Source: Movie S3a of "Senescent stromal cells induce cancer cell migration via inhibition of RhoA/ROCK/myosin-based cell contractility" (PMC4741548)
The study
The authors make human lung fibroblasts (WI-38) senescent with bleomycin, collect the serum-free medium they condition (Sen CM), put it on human T47D breast cancer cells, and test what it does to cell shape, movement, cytoskeleton and traction forces, with and without drugs against microtubules or the actomyosin system.

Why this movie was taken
It is the Sen CM-alone reference in a set that also includes fresh medium, Sen CM plus nocodazole and Sen CM plus taxol. Phase contrast, single panel, no fluorescent marker. By the methods, tracked cells had about 24 h in their medium before filming, then were imaged with a 10x objective every 15 min for up to 36 h. The clock here runs from 00:00 to 32:15 h. No scale bar is given.

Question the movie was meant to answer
What shape does a T47D cell have in Sen CM without added drug, and does its shape or position change over time?

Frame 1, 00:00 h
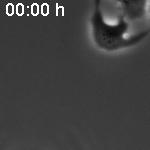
The system is a T47D cell, a human breast cancer cell of luminal epithelial origin, living on secretions from senescent fibroblasts. T47D cells usually hold together in compact islands through E-cadherin junctions and move little. Senescent fibroblasts are known from other work to release cytokines, growth factors and proteases, which can loosen such junctions and stimulate migration. A crawling cell pushes its front out by actin polymerization, grips the substrate through integrin adhesions and pulls up its rear with myosin II, while microtubules help keep front and rear distinct and support long extensions. This drug-free movie probably provides the reference for asking how shape and movement depend on those parts.

At the clock's start the cell has probably had about a day in this medium, so the frame shows an already conditioned state. One cell, or a small group cut off by the field edge, has spread a broad, smoothly curved, granule-speckled margin onto open substrate, with thicker, phase-bright material behind it. Narrower extensions run from its sides out of view. That margin could be a leading lamella or simply the resting edge of a spread cell; a single frame cannot separate these. The bright rounded bodies may be vacuoles, thick cell regions or an overlying cell. The substrate beyond is free of cells, leaving room to move.

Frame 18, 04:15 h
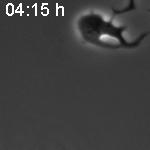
The T47D cell is remodelling its shape rather than simply advancing the broad margin seen earlier. That margin does not push farther onto open substrate. The cytoplasm behind it draws back, leaving a thin curved strand around a widening bay, largest near 02:00–02:45 h. A dark process then meets the strand and closes the bay into a hole, which shrinks to a slit by 04:15 h as cytoplasm refills it. Because the bay first opens to the outside and its interior matches bare substrate, the earlier "bright bodies" are better read as gaps brightened by phase halo than as vacuoles or an overlying cell.

Meanwhile, the upper extension thins to a thread and is gone by 03:30 h, and the blunt end shifts modestly sideways, leaving an elongated cell with narrow, branched processes behind it. Myosin II contraction and adhesion release probably drive the thinning, and actin protrusion the refilling, but neither is labelled. Whether this becomes sustained migration remains open.

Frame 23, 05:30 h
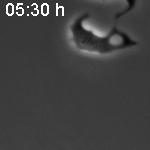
The T47D cell is now polarizing: it advances its broad margin onto open substrate while withdrawing its opposite side. From about 04:45 h the outer edge moves outward and gains bright, angular rims, probably ruffles or thickened lamella driven by actin polymerization. The dense, dark cell body becomes paler and more granular, suggesting that it flattens as it spreads.

On the opposite side, cytoplasm clears from a scalloped bay by 05:00 h, leaving a crescent-shaped cell. The long rear process shortens steadily to a blunt spike, and the link to the branched process behind, which may belong to a neighbour, thins to a faint thread. Adhesion release with myosin II contraction would explain both, but neither is labelled.

The hole has not filled as the last note suggested it might; it persists, rounds up and shifts rearward by nearly half its own width, away from the advancing front, while the neighbouring process stays put. Cytoplasm therefore seems to take over the hole's front side as its rear side opens into the shortening process. Edges that move like this fit a gap over substrate, with tension around its rim probably rounding it, although a vacuole is not excluded. Front and rear now move in the same direction, but the net shift is still small.

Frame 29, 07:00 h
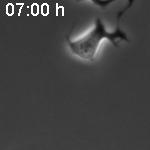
The T47D cell is turning its crescent into a fan: a thin, broad front on open substrate, drawn into a narrow dark neck at the rear. From 05:45 h one stretch of the outer margin caves inward beside the hole and becomes a straight flank, while the opposite horn thins to a barely visible thread that still trails from the front's side corner. The front advances only modestly, so much of the polarity comes from pulling in the sides. Flanks stretched between sharp corners suggest contractile actin bundles anchored at adhesions. Brightness follows these indented flanks, so the earlier bright rims were more probably steep edges than ruffles.

At the rear, the hole widens until about 06:15 h, then shrinks; by 07:00 h its rim looks broken, leaving short strands. This favours a gap over substrate rather than a vacuole. The rear remains tethered to the branched process, and a new spike grows from the neck, perhaps a retraction fibre or protrusion. Residual rear attachment may be holding back net movement.

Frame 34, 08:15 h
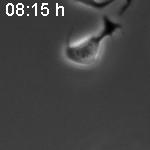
The T47D cell is detaching and gathering in its rear while its front creeps forward. Until about 07:45 h the broad margin edges outward and the flank nearest the rear neck shifts inward. Then, within half an hour, the side process behind the neck shortens and merges with it into one dense, angular knot, and the remaining strands around the old hole disappear. The thread to the process behind is also lost, leaving a clear gap by 08:15 h. Myosin II contraction and adhesion release probably drive this withdrawal, though neither is labelled.

Losing that tether has not yet brought the rear forward. The knot stays well back, joined to the granular front by a stalk that narrows sharply after 07:45 h, so the cell probably still grips the substrate there. The knot's dark contrast suggests thick, compacted cytoplasm, although an attached cell cannot be excluded. Meanwhile the front's sharp corner near the straight flank rounds off, as if an adhesion there has let go. Net displacement remains modest.

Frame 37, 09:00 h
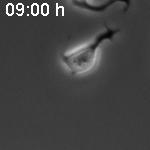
The T47D cell is drawing its rear cytoplasm toward its body while its front keeps creeping forward, but it has not clearly let go behind. The compact rear knot elongates toward the body and the narrow stalk thickens, mainly by 08:30 h, which weakens the idea that the knot is an attached cell. Front and knot appear to move forward together, yet the neighbouring process shifts the same way by nearly half as much, so part of this is probably movement of the field. The remaining advance is shared by the front and the middle of the knot; the rearmost tip gains little. Myosin II contraction working against a still-gripping rear is the likely driver. Fine threads still trail from the knot, probably retraction fibres at remaining grip points, while the gap to the neighbouring process widens. A faint trace behind the front's side corner shrinks to a speck, suggesting a similar fibre is being lost there.

At the front, a small dark point appears by 08:45 h, and the margin between it and the side corner becomes straight. This fits a new adhesion or short protrusion with a tensed edge beside it. The rest of the margin stays smoothly curved and advances, probably by actin assembly.

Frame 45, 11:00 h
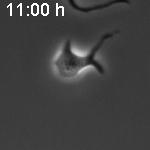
The T47D cell is changing from a fan with one tail into a multipolar, star-like shape, so its front-rear polarity weakens. By 09:45 h a blunt process has grown from its rear flank onto bare substrate; its tip then stays nearly fixed while the adjoining flank caves in and the process darkens. A short thread from the opposite side corner fades by 10:15 h, but a broader spike extends there by 10:45 h and thickens. Actin assembly, perhaps supported by microtubules, probably builds these arms, and contraction between their anchored tips probably curves the edges.

The broad front bulges modestly past the spike's side. The straight edge and dark point at the front are gone by 09:45 h, so any adhesion there was brief.

The rear knot has drawn out into a thin tail whose tip has hardly moved, so the cell is still held at its rear end. As the body shifts away, the tail thins near its tip, perhaps approaching release.

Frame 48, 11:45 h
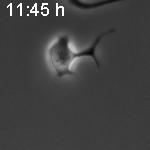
The T47D cell is regaining front-rear polarity along a new axis: its body shifts away from the tail and toward the spike's side, leaving a Y-shaped rear behind. The three-way junction moves little compared with the body, and the neck between them narrows by 11:30 h into a thin, longer stalk. Both rear arms thin, the blunt one to a thread, while their tips withdraw only slightly. Cytoplasm has probably drained toward the body while adhesions still hold the rear, so this is stretching rather than release.

The spike does not persist as a separate arm. Dark, granular cytoplasm fills its base and, by 11:45 h, it has become a broad, blunt end of the body. The outer flank beside it advances modestly. Meanwhile the formerly smooth front caves in by 11:30 h between two corners, fitting lost protrusion and tension between adhesions. The old front is becoming a side, so the cell appears to be turning.

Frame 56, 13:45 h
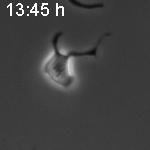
The T47D cell resolves a contest between two opposite ends in favour of its old front, so the turn suggested at 11:45 h did not hold. Until about 12:45 h both ends extend: the blunt end that grew from the spike lengthens slightly, while the caved-in old front fills with dark, probably thick cytoplasm. By 13:30 h the old front has spread into a smooth, rounded margin, and the spike's end has collapsed into a narrow, curved arm. The granular body shifts toward the winning front, fitting actin-driven spreading there and contraction drawing cytoplasm out of the losing arm.

That arm's tip stays almost in place, so it is probably still attached. The old tail also remains anchored at its junction, although its shorter branch disappears by about 13:30 h and the longer one thins and shortens slightly. The body thus moves away from two persistent rear extensions; incomplete rear release probably still limits whole-cell displacement.

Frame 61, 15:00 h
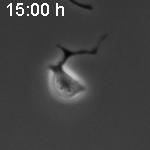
The T47D cell commits to its renewed front and hauls its granular body forward, leaving the rear stretched out behind as a branched stalk. The front stays smooth and rounded as it advances, and the body moves away from both old extensions. By 14:15 h their bases have merged into one dark neck, and from 14:30 h this lengthens into a stalk. Actin-driven spreading in front and contraction behind probably share the work.

Rear release is uneven. The curved arm, whose tip was holding at 13:45 h, withdraws to a short spike, so that grip is probably failing. The old tail's junction and far tip hardly move, although the junction slims as if draining cytoplasm. One side corner of the body stays nearly fixed and becomes a rear spike as the cell passes it, fitting a retained adhesion.

By 15:00 h the opposite corner sharpens, with a straight flank running back to the stalk; this suggests a new anchor under tension and perhaps another turn. The separate process farther behind also shortens.

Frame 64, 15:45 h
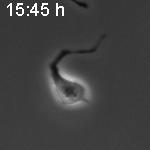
The T47D cell resolves its fan into a teardrop with a single long tail, trading width for length as it keeps creeping forward. The granular body and rounded front advance modestly, while rear cytoplasm narrows into a dark segment that lengthens the stalk by 15:45 h. The curved arm's remnant disappears, and the rear side spike, still visible at 15:30 h, merges into the tail. Contraction of the rear flanks probably gathers this cytoplasm.

The tail's far tip barely withdraws, and its sharp bends stay near the old junction and side spike. A tail held only at its tip should straighten under tension, so adhesions probably persist at these bends.

The corner read at 15:00 h as a new anchor was brief: it blunts by 15:15 h, and its straight flank later bulges, suggesting relaxed tension. By 15:45 h a thin spike extends beside the front; it could be a new protrusion or a retraction fibre. The separate process behind shortens further.

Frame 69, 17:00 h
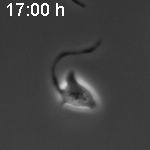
The T47D cell gives up its single rounded front and becomes multipolar again, with two new arms opening an axis across its former path. By 16:15 h the front has flattened into a straight edge between two corners, which fits lost protrusion and tension between adhesions. The corner on the tail's side briefly forms a dark foot, then thins to a faint remnant. The opposite corner extends and thickens into a blunt end where the thin spike had been, so that spike more likely marked a protrusion or anchor than a retraction fibre.

From 16:30 h a new process grows from the back flank beside the tail's base, lengthening and darkening by 17:00 h. Actin assembly probably builds it, perhaps with microtubule support.

The tail's thick base drains into a slender strand. Its tip withdraws about as far as the granular body moves in the same time, so the rear is now catching up while the front stalls. The tail's sharp bends relax into smooth curves, suggesting the grips there are weakening too, but its persistent curvature implies some attachment or low tension. The granular body itself shifts only modestly.

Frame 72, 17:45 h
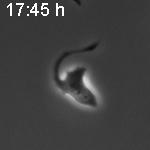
The T47D cell is reversing its polarity: the arm that grew from its back flank becomes a broad new front, facing back toward the tail's side. By 17:15 h its narrow tip has widened into a square edge, and by 17:45 h dark, probably thick cytoplasm fills it. Actin-driven spreading probably widens the arm, while contraction pushes or draws cytoplasm into it.

The former front gives way. Its faint foot beside the tail is lost by 17:15 h, then that edge pulls in and becomes an oblique, slightly hollow flank. The opposite blunt end sharpens but hardly moves, so it probably remains attached and is becoming a rear. The flank between it and the new front also caves in, fitting tension between two anchored ends.

The tail shortens modestly and thickens, and its curve shifts inward. This supports weakened grip along its length, with its cytoplasm being gathered rather than drained further. Overall displacement is small and runs back along the former path.

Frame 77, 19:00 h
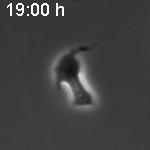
The T47D cell is gathering its thick cytoplasm toward the old tail, turning that former rear into its heavy end. Until 18:45 h change is slow: the square edge read as a new front rounds off without advancing, so it was not a lasting front. Then, within 15 minutes, the bay between this arm and the tail closes, and the two merge into one dense, dark mass. The mass keeps the tail's outer curve as its flank, suggesting that cytoplasm filled the bay while the tail's base was absorbed. Contraction, perhaps with actin protrusion into the bay, could drive this abrupt step.

The remaining tail shortens markedly, with its dark segment pulled toward the body and only a faint thread near the old tip, probably a retraction fibre.

The opposite end hardly moves. It squares off between two corners while both flanks cave in, leaving a granular waist. This fits adhesions holding that end as tension and cytoplasmic shift narrow the middle, so the body moves back before its new rear releases.

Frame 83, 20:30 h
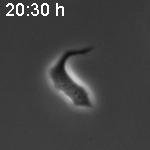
The T47D cell re-extends its old tail and then returns its thick cytoplasm to the middle, so the heavy end described at 19:00 h was temporary. By 19:15 h the tail's dark segment has merged into the mass, leaving a faint thread; by 19:30 h a thick, pointed arm reaches out along that thread's line to about its former tip. The thread was therefore probably still attached and may have guided actin protrusion or cytoplasmic flow back along it.

The arm then holds with little change until 20:00 h. By 20:15 h the bay on the cell's outer flank largely fills and the narrow waist widens, while the arm's base thins. By 20:30 h the arm is a slender, curved tail and the body a broad, granular slab, fitting cytoplasm draining back as actin spreads the flank. The inner flank hollows further, probably under tension between the tail's tip and the opposite end, which tapers to a corner but barely moves. With both ends held, the body shifts modestly sideways, toward its outer flank.

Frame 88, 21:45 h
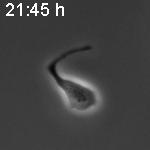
The T47D cell re-establishes a single front at the end that had seemed fixed, returning to the one-tailed teardrop seen around 15:45 h. That end's sharp corner blunts by 21:00 h and is rounded by 21:15 h. A small notch opens in it at 21:30 h but fills by 21:45 h, leaving a broad, smooth margin. This fits loss of the corner's grip followed by actin-driven spreading, so the reading at 17:45 h of this end as a future rear did not hold.

Behind it, granular cytoplasm withdraws from the tail's base. The base darkens and narrows progressively, and by 21:45 h has become a thin neck, probably through flank contraction and drainage toward the front. The outer flank's former corner stays almost in place and becomes the tail's sharp bend, which suggests a retained adhesion there. The tail's tip also barely moves. Much of the change is therefore redistribution of cytoplasm, with only modest advance of the front.

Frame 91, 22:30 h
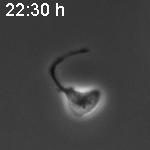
The T47D cell broadens its front from a teardrop into a fan and then a crescent, so its long inner flank becomes the rear edge. By 22:00 h the front has widened and that flank runs straight to a new corner. By 22:15 h the flank caves in between this corner and a small knob at the tail's base, fitting contraction between two held points. The corner is blunt and dark by 22:30 h, so it may be thick cytoplasm or the start of another arm.

The opposite margin advances modestly and turns paler, probably as a thin, actin-driven lamella, while the dark granular centre follows part of the way.

As the body moves off, the tail's stretch beside it lengthens and slims, fitting drainage. Its sharp bend has softened into a curve by 22:30 h and its tip has slipped slightly toward the body, so the adhesion inferred at the bend at 21:45 h is probably weakening. The tail nevertheless stays attached and still lags.

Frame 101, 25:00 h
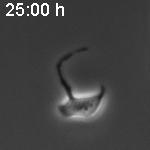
The T47D cell abandons its broad crescent front and becomes multipolar again, with a new foot growing on the tail's outer side. The smooth margin flattens by 23:15 h and then hollows slightly between corners, fitting lost protrusion and tension between held points. At one corner the foot emerges at 23:15 h, is dark and narrow by 23:45 h, and broadens to a blunt lobe by 25:00 h. Actin assembly probably drives it, making it a candidate front, although earlier arms like this did not last.

The blunt corner noted at 22:30 h does become an arm: it lengthens into a spike by 23:45 h, then slims while its tip holds roughly in place, probably as cytoplasm drains from an anchored end.

The tail's base thickens at 23:00 h, then thins, leaving uneven swellings. Its curve shifts inward and its lower stretch straightens, suggesting lost grip along its length and rising tension. The tip barely moves, so the slip seen by 22:30 h did not progress to release, and net displacement is small.

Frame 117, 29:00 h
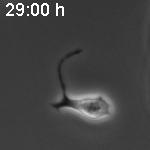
The T47D cell repolarizes away from its new foot and becomes a teardrop again, this time with a forked rear made of the foot and the old tail. The foot first reaches farther out, by about 26:15–26:30 h, and sharpens between two corners, but the body does not follow and it fails as a front. It then darkens and slims through 28:15 h while its tip holds or slips back slightly, fitting cytoplasm draining from an anchored arm.

The opposite spike fades and shortens to a stub by 27:00 h, so the anchor inferred there at 25:00 h has let go. That end then spreads into a rounded margin by 27:45–28:15 h, probably through actin assembly. The granular body moves into it, leaving a narrow, dark junction by 29:00 h; flank contraction probably helps. A stronger halo around the body suggests that it has also thickened.

The tail's tip withdraws only slightly and thickens, while its lower stretch thins. Both rear arms still hold, so the body shifts modestly without whole-cell release.

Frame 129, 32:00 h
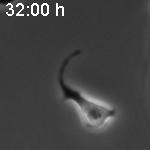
The T47D cell lets go of one rear anchor, creeps forward, then starts to repolarize sideways. The foot slims to a thread by 30:00 h and is almost gone by 30:30 h, so the grip inferred there at 29:00 h has failed. The tail and stalk become one smooth curve whose lower stretch thickens, as if it has taken up some of the foot's cytoplasm. From 30:45 h a dark swelling builds at the body's base and merges into a thick neck by 32:00 h, probably contracted cytoplasm from the flanks.

As the foot lets go, the rounded front advances by about a fifth of the body's length, fitting release of a brake, but it stops near 31:00 h and the tail's tip still barely moves. The front then sharpens into a dark corner joined to the neck by a straight flank, fitting tension between held points, while the opposite margin bulges outward with the granular centre shifting toward it. Without added drug, this cell remains elongated and repeatedly reshapes itself, but its persistent tail probably still limits net movement.

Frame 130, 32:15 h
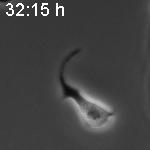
The T47D cell rounds its front and loses the corner that was pulling it sideways, ending the movie as a teardrop with one long tail. The dark, blunt corner slims to a thin spike while its tip stays nearly in place. The hollow margin beside it fills out into a smooth curve, fitting cytoplasm draining from a still-anchored point as tension eases there or actin spreads the edge. The granular centre, perhaps marking the nuclear region, barely shifts and the bulging margin makes no clear advance, so the sideways repolarization suggested at 32:00 h is not confirmed.

The thick neck persists, with a small spur at its outer corner that may be a remaining grip point. The tail keeps its curve and its tip does not withdraw, so the rear is still attached. In this cell, without added drug, shape turns over within 15 minutes to hours, whereas an attached rear still accompanies limited whole-cell movement.

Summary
A crawling cell normally extends an actin-driven front, grips the substrate through adhesions and retracts its rear by myosin II contraction. None of these parts is labelled here, so their roles are inferred. The T47D cell starts broadly spread at the field edge, polarizes around 05:30 h, and loses its link to a neighbouring process by 08:15 h. Its rear knot is then drawn out into a tail. It becomes multipolar, with competing ends (11:00–13:45 h), before forming a teardrop with one long tail at 15:45 h. New arms and cytoplasmic shifts reverse its polarity from 17:00 to 19:00 h. The teardrop returns at 21:45 h, gives way to a crescent and several arms, and reappears by 29:00 h and at 32:15 h. The body's net movement is away from its starting place, with a long stall around 16–22 h. Body and tail do not move in step: up to 15:45 h the body moves about twice as far as the tail's tip, and the tip then catches up, mostly between 15:45 and 20:30 h, while the body stalls. The rear therefore releases slowly and unevenly, but it does follow.

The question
The movie answers this largely for one cell. In presumed Sen CM without drug, this cell is usually elongated, with a granular body and one or more thin processes; a one-tailed teardrop recurs (15:45, 21:45 and 32:15 h). Both shape and position change. Shape can turn over within 15 minutes, while the body moves more slowly, more than its own length between 09:00 and 32:15 h, mostly before 15:45 h and again after 21:45 h. Speed cannot be given without a scale bar. In the companion fresh-medium movie the T47D cell stays round and almost in place for 36 h, and in a wider Sen CM field many cells, though not all, form similar tails, forks and crescents. These comparisons fit an effect of Sen CM, but the main movie is one cell with an uncertain treatment label, so it cannot show this alone.

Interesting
1. The tail regrows along its own thread (19:00–19:30 h), to about its former tip. Retained adhesions or membrane may guide re-extension. The regrowth is clear, its cause uncertain. Live actin and paxillin imaging, with laser cutting of the thread, would test this.

2. The cell repeatedly returns from multipolar shapes to a teardrop, hours apart. This could reflect competition between fronts for Rac activity or membrane, or merely chance. The recurrence is visible, but a regular rhythm is unproven. Shape tracking in many cells with a Rac biosensor, in Sen CM and fresh medium, could separate these.

3. The tail's tip catches up mainly while the front stalls, and corners and failed fronts often become thin, anchored arms. Weak adhesion turnover at the rear may slow movement and separate it into front-led and rear-led phases; moderate confidence from one cell. Paxillin lifetimes and traction maps along the tail, with and without low-dose blebbistatin or FAK inhibition, would test whether grip or weak contraction is limiting.

